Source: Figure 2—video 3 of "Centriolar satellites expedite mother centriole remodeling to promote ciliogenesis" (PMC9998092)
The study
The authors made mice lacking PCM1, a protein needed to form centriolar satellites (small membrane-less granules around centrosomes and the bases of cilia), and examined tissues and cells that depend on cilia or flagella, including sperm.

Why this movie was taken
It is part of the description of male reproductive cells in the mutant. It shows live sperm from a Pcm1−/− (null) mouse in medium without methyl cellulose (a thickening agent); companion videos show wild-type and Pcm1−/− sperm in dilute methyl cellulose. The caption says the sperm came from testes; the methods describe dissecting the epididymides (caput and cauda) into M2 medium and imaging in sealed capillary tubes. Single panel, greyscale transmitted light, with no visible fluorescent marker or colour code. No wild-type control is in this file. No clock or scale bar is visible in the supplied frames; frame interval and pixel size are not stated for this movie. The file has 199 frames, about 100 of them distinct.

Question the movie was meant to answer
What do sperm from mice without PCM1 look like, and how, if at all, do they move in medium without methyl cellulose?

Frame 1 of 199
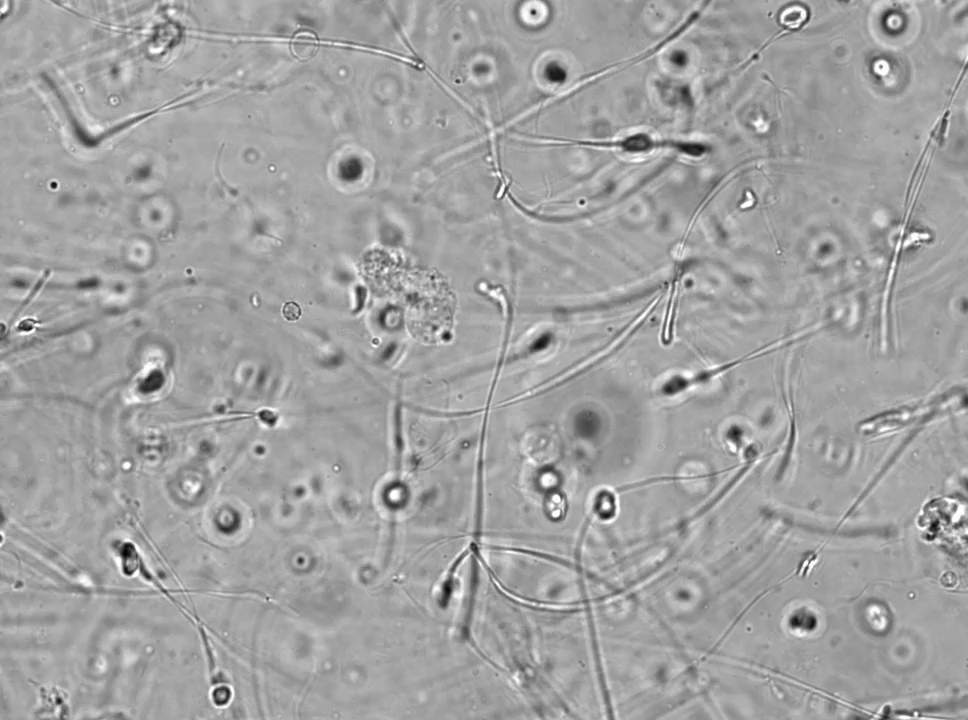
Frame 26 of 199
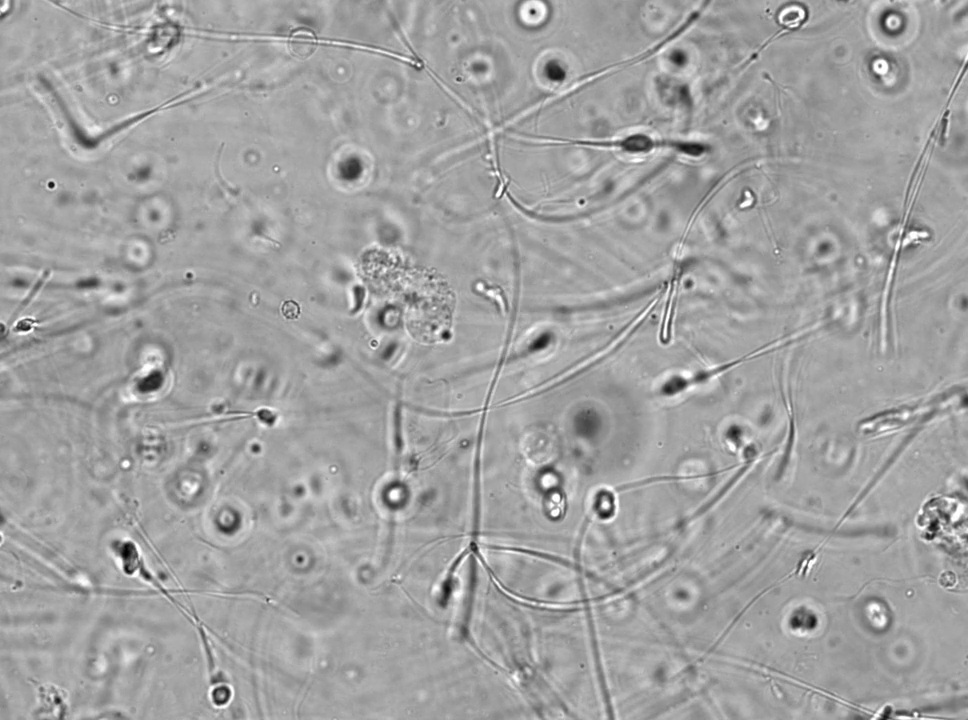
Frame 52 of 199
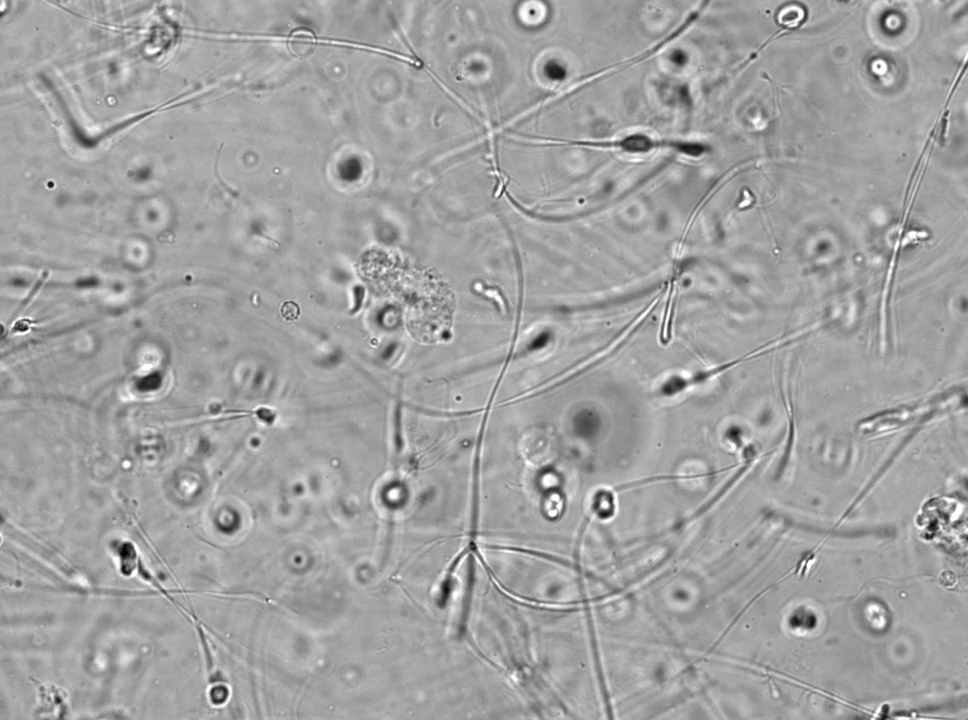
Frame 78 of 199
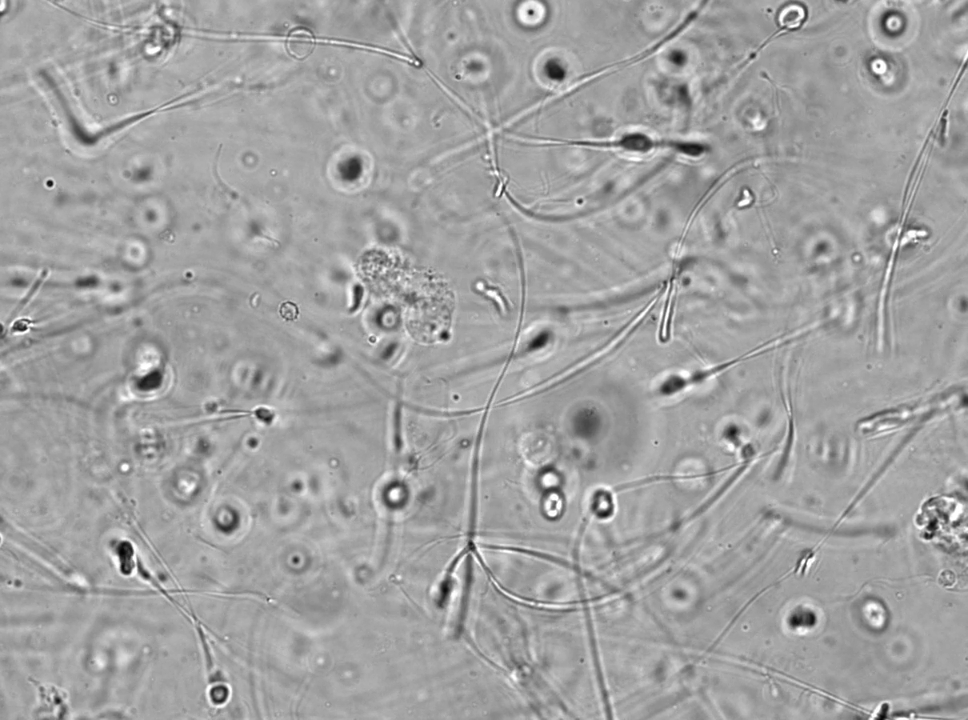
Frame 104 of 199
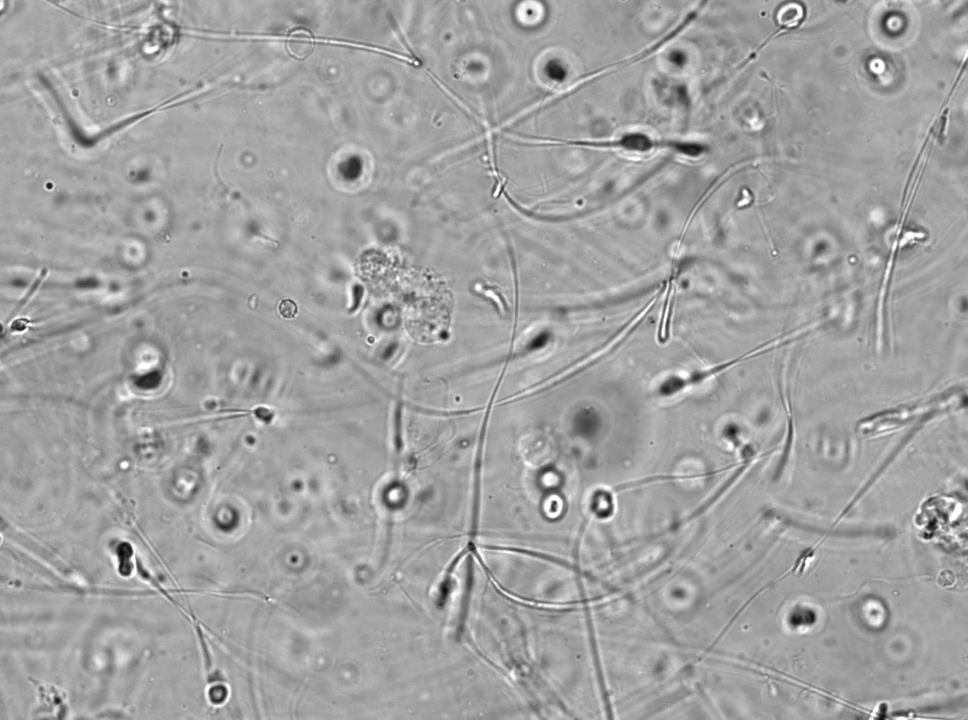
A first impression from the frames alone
One Pcm1-null flagellum keeps a small, tipward wave going while every neighbour is still. Seen: as recorded in the notes, this flagellum swings for about 14 cycles. Each level reaches its extreme after the level nearer the thick end, and no other tail beats. Known: dynein-driven doublet sliding with switching between sides makes such waves. Inference: loss of PCM1 need not abolish motor activity or bend propagation, so the failure looks like a sharp difference between cells rather than a uniformly weak beat across the population. One beating cell is too few to establish such a split.

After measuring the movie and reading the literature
Two tails, not one, move in PCM1-null sperm
In one film of sperm from a mouse lacking PCM1, one trapped tail sends small regular waves towards its tip and a second, initially overlooked, tail trembles fast and irregularly, while 18 other sampled tail positions do not beat; a later knockout study had already measured that a minority of such sperm still move.

What cannot be tested comes first. There is no wild-type sperm in this medium, no viability stain, no frame interval and no faster recording, so neither the cause of stillness nor a bimodal split between cells can be judged. The only other null movie, in methyl cellulose, shows no beating: 0 of 1,435 image blocks exceed 0.5 px, whereas the same scan finds 120 of 3,409 here and 99 of 280 in wild type.

PCM1 builds centriolar satellites, and the source text calls sperm lacking it immotile. The first reader saw one tail beating among still neighbours.

The wave is real in that one tail. With duplicate frames and drift removed, it repeats every 6.9 distinct frames, 14.5 cycles in the clip. Phase falls steadily by 233 degrees over 315 px towards the tip, and amplitude rises from about 3 px to a peak of 7.4 px before dipping to 6 px near the tip. Both half-clips give the same gradient and cross-correlation lags rise from 0 to 4 frames. Its thick end swings beyond a near-still point at a tail crossing. Other tails carry 0.04-0.17 px at this rhythm, while debris and a head near the focal tail carry 0.58 and 0.33 px, presumably by contact, nearby flow or optical overlap. A 0.1 px field jitter at twice the rhythm is too small to matter.

The stillness of every neighbour is not real. A second cell at upper left trembles at 0.97 px, against 0.10-0.24 px at 18 other tail positions; its motion alternates from frame to frame (lag-1 autocorrelation -0.30), whereas all 18 positions and two freely jittering dots are positive. That argues against thermal motion. It moves in phase along its length, without a visible wave, but a regular beat sampled too slowly could look the same.

So the count is one waving tail, one trembling tail and 18 of 18 other positions not beating, in one field. Dynein-driven motion is a strong inference for the first tail and a weaker one for the second. A sharp on/off difference is not established, and the smaller second mover speaks against its simplest form.

The paper's caption for this movie says 'disrupted movement' although the text says 'immotility'; Figure 2, its supplement and the reporting form contain no motility data. An independent Pcm1 knockout has 37.8% motile sperm against 90% in wild type. Residual movement is therefore known; only the single-tail detail is added.

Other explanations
1. Vibration or flow: for, 0.1 px field jitter at twice the rhythm; against, 0.01-0.17 px elsewhere at the rhythm and a 233 deg lag along the tail; under 0.02.
2. Passive tail shaken at its base or crossing: for, contact at (545,470), tipward lag also expected passively, thick end swings too; against, amplitude grows distally (not monotonically: small dip at y=520, fall near the tip), other tails at the crossing move only 0.13-0.14 px at the rhythm; 0.03.
3. Second tail is thermal: for, broad spectrum, small amplitude; against, negative lag-1 autocorrelation while 18 of 18 tail positions and both jittering dots are positive; 0.05.
4. Second tail is a regular fast beat sampled too slowly (aliasing): not excluded; no faster record is available; 0.35.
5. Still cells are dead, aged or stuck: untested, no viability stain; 0.4 that it contributes.

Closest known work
Nearest: PMC12203921 (opened), an independent Pcm1 knockout: 37.80% motile and 4.60% progressive sperm against 90.00% and 18.20% in wild type, flagellum biogenesis unaffected. Same: a minority of null sperm still moves. Left as new: only the single-tail description (base-to-tip lag; a second tail with non-propagating tremor).
PMC3887133 (opened): Azi1/Cep131 null, no motile sperm, flagella mostly absent; differs, no beating seen.
PMC12346347 (opened): Sdccag8 truncation, motility dramatically reduced, malformed tails; different gene and severity.

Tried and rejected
Two trackers failed on the thin distal tail: row correlation (scrambled mainly above y about 350) and gradient displacement (above y about 450). A continuous path trace, checked by overlay, replaced them. 'The 60 strongest moving blocks are all on these two cells' is true but the next strongest include non-flagellar debris and dots (0.5-0.7 px), so the claim now rests on the 18 named tail positions. Seconds: companion movies are stamped 10 ms per distinct frame, this one is not, so 14.5 Hz is conditional. Wild-type amplitude comparison dropped: different medium, unknown scale. Not possible: same-medium wild type, viability, bimodality, aliasing test.

